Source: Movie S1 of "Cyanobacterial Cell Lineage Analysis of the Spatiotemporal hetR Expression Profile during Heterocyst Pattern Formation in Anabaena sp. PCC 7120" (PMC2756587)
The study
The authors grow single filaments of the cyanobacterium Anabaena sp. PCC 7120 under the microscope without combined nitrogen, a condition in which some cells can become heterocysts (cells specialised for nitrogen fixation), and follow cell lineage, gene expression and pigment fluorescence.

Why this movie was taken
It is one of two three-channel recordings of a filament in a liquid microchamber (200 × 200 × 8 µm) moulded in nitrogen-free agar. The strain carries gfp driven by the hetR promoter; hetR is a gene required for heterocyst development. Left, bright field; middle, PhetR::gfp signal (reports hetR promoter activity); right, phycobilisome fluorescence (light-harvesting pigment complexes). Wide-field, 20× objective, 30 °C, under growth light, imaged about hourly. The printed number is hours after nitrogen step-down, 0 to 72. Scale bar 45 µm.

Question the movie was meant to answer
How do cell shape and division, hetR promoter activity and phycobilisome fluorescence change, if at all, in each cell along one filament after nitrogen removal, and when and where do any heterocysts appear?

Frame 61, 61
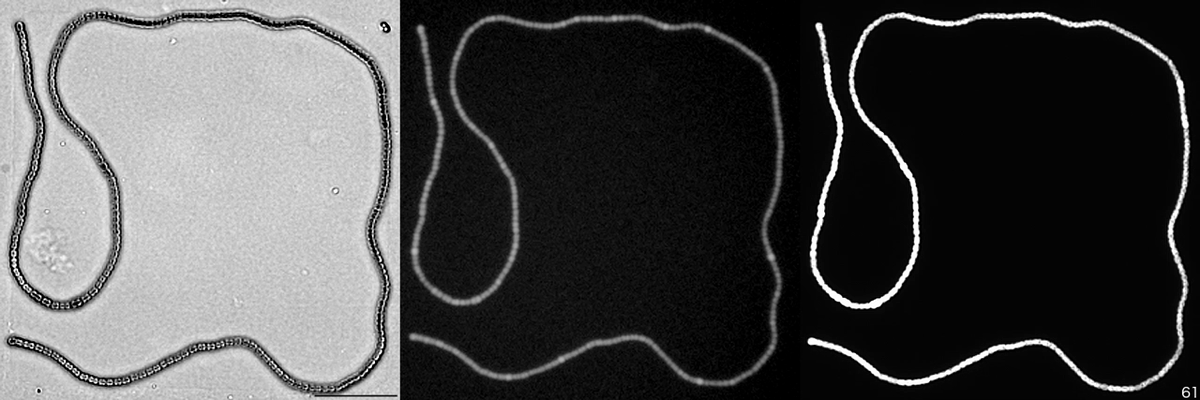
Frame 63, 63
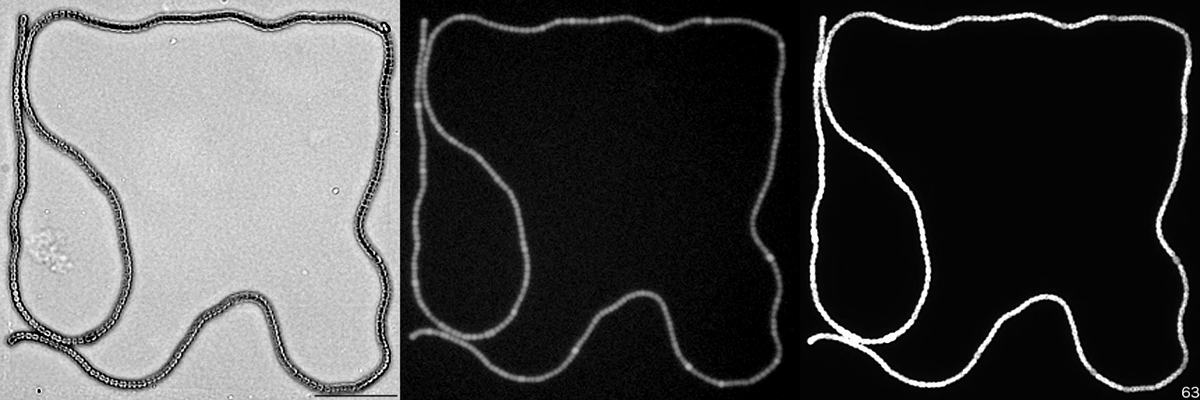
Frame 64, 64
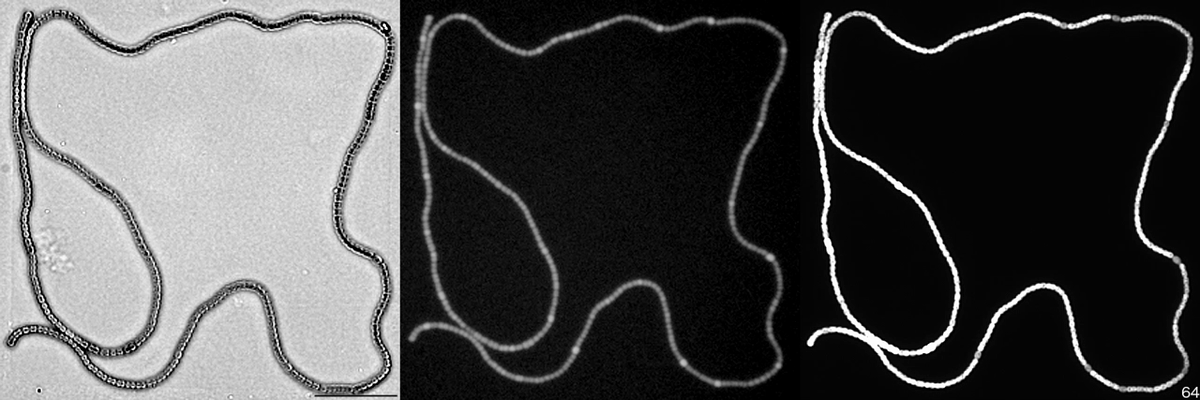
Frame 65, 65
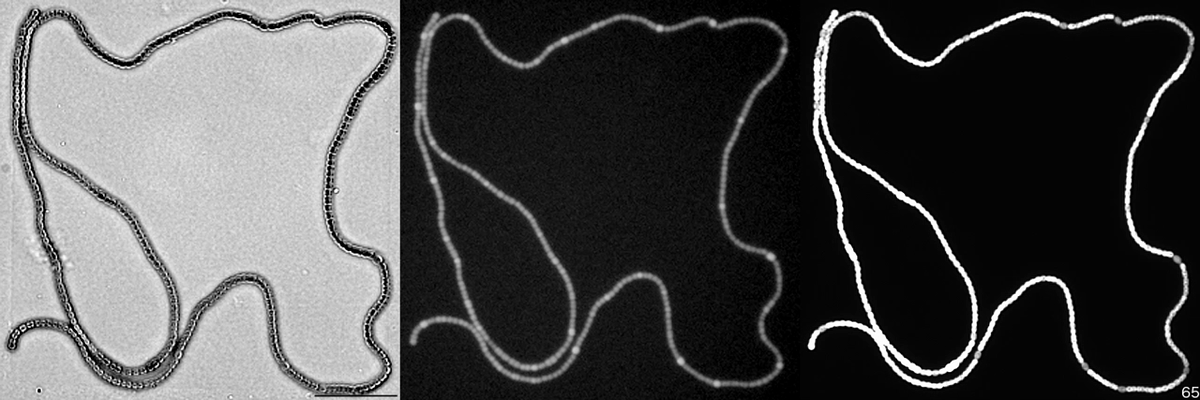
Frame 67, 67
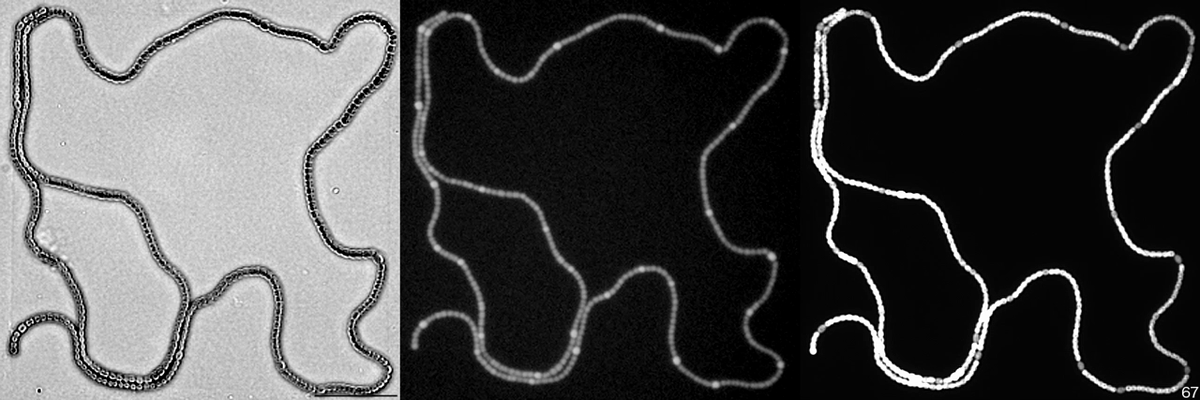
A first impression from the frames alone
Differentiating cells become hinges, turning the buckled filament into straight segments joined by kinks. By hours 69 to 72 parts of the chain look polygonal: fairly straight vegetative stretches meet at sharp angles, often at dim, hetR-bright cells. The notes record nearly twice the average bending at these cells, and one side-wall-arm cell was hetR-bright while its stretch was still nearly straight at hour 67 and kinked by hour 69. In that case the cell change preceded the bend. Inference: narrowing junctions lower local bending stiffness, so candidate spacing may set the shape a confined filament adopts. Heterocyst junctions are known to narrow, but bending of the chain as an early readout of that process is not covered by the background.

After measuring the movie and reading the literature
Filaments bend preferentially at cells becoming heterocysts
In two crowded cyanobacterial chains, bends gathered at many of the cells that had switched on the heterocyst gene, and on average those places were not unusually bent before the cells switched on.

First, what is missing: nobody has measured stiffness here, so 'hinge' is an inference, and the one movie outside a chamber that I could measure did not show the effect (S3, 6 cells).

An Anabaena filament growing in a closed agar chamber must fold as it lengthens. I traced both chamber filaments, measured turning at each point, and compared hetR-bright cells with the same positions slid along the same chain.

The bias is real in both. At hour 72, 31 of 46 bright cells in Movie S1 and 36 of 49 in Movie S2 turn more than their chain's median, and 20 and 23 are in the top quartile (both p<0.0005). In S1, 13 of the 16 sharpest kinks lie near a bright cell where 28% is expected, yet 19 of 41 milder bends do not. The size is 1.3-1.7 fold, not two-fold. S1 shows no excess at hours 61-63, and hour 67 is significant by mean angle but not by the top-quartile count. Artificial bright spots did not change measured angles.

The order in time holds on average. Positions that will later brighten are at chance in both movies. For 30 S1 cells that brightened at hours 63-69, relative turning was 1.01 just before and 1.41 at hour 72; it rose in 21 and did not in 9 (p=0.043). One side-arm cell bent before crossing threshold. Changes over single frame pairs are mostly not significant, and S2 cell mapping is less exact.

The cause is open. In S1, bright cells that moved are the strongly bent ones (49.9° against 28.7° for still cells, hours 65-72), which fits a soft joint. But bright cells also keep their place more than the rest of the chain (9 of 25 in S1 over hours 65-72, 6% expected; 11 of 29 in S2 over hours 66-72, 9% expected), and in S2 these still cells are very bent. Adhesion or wedging may therefore contribute. Local growth arrest is also possible.

The source paper does not discuss filament shape at heterocysts; Figs 1-3 and S1-S7 were looked at (some lineage pages as text only) and plot no angles. In its liquid cultures many heterocysts sit in fairly straight filaments by eye, so a kink is not obligatory. The nearest report is a remark on bending and breakage at heterocyst connections in mreB/C/D mutants (PMC9503725). What is new is the counted, timed bias in two confined filaments. My search covered titles and abstracts of open papers only.

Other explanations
1. Anchors, not hinges (about 0.25; may act together). Seen: bright cells move less than the rest. S1 h65-72, 9 of 25 moved under 3 px (6% expected); h69-72, 25 of 39 (41% expected); S2 h66-72, 11 of 29 (9% expected). Not seen early: S1 h61-63 1 of 9 (p=0.13), S2 h60-66 1 of 12 (p=0.22). For: S2 still cells (n=11) end at 54.4° vs chain 29.2°. Against: S1 still cells have no excess over h65-72 or at h69, although they do at h72 over h69-72 (37.5 vs 30.6, p=0.019). Adhesion or wedging is inferred; immobility could partly follow from geometry.
2. Local growth arrest or swelling of a non-dividing cell (about 0.17): not tested; stiffness not needed.
3. Bends favour differentiation (about 0.06). Against: future bright positions at chance, p=0.06-0.93 in S1, 0.62-0.83 in S2. The p=0.06 (h61, ratio 1.10, n=36) and the early side-arm cell leave a little room.
4. Chamber walls and corners (about 0.04): the excess is also in the interior (S2 40.6 vs 28.0; S1 h72 37.2 vs 30.6; S1 h69 30.3 vs 26.3), weaker than at walls in S1.
5. Tracing artefact (about 0.03): pasted-spot control unchanged; no excess at h61-63.

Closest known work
PMC9503725 (passages opened) is nearest: in mreB/C/D mutant backgrounds, 'some points of filament bending, eventually leading to filament breakage, at a heterocyst-vegetative cell connection'; it also states that the heterocyst neck narrows the contact. Same: bending located at heterocyst connections. Left as new: a counted bias in filaments with no septum mutation, its timing relative to hetR-gfp, growth in confinement, and the low displacement of bright cells.
PMC9326267 (word search): stiffness of Oscillatoriales filaments; only a reference-list hit for Nostoc.
PMC11178357 (word search, no match): bending moduli and self-buckling of gliding filaments.
PMC10805033 (word search, no match): single-cell differentiation in Anabaena.
PMC8262864, PMC5591844, PMC6463045: abstracts only, septal structure.

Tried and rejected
Pasted-spot artefact test: no effect. Bend-first: future positions at chance. Walls only: interior excess too. Brightness dose: no correlation (rho 0.04-0.17). Pure anchoring: not supported in S1 over h65-72, but supported by S2 still cells. S3 replicate: negative, 6 cells. 'Nearly twice': not reproduced for the whole set. The claim that every differentiating cell becomes a kink: rejected (31 of 46). A check printed nothing, probably a timeout; rerun as a check. Limits: hand-placed waypoints in crowded regions; broken S1 chain at h72 joined across 19 px; hetR-bright includes cells that may not become heterocysts; two filaments only.

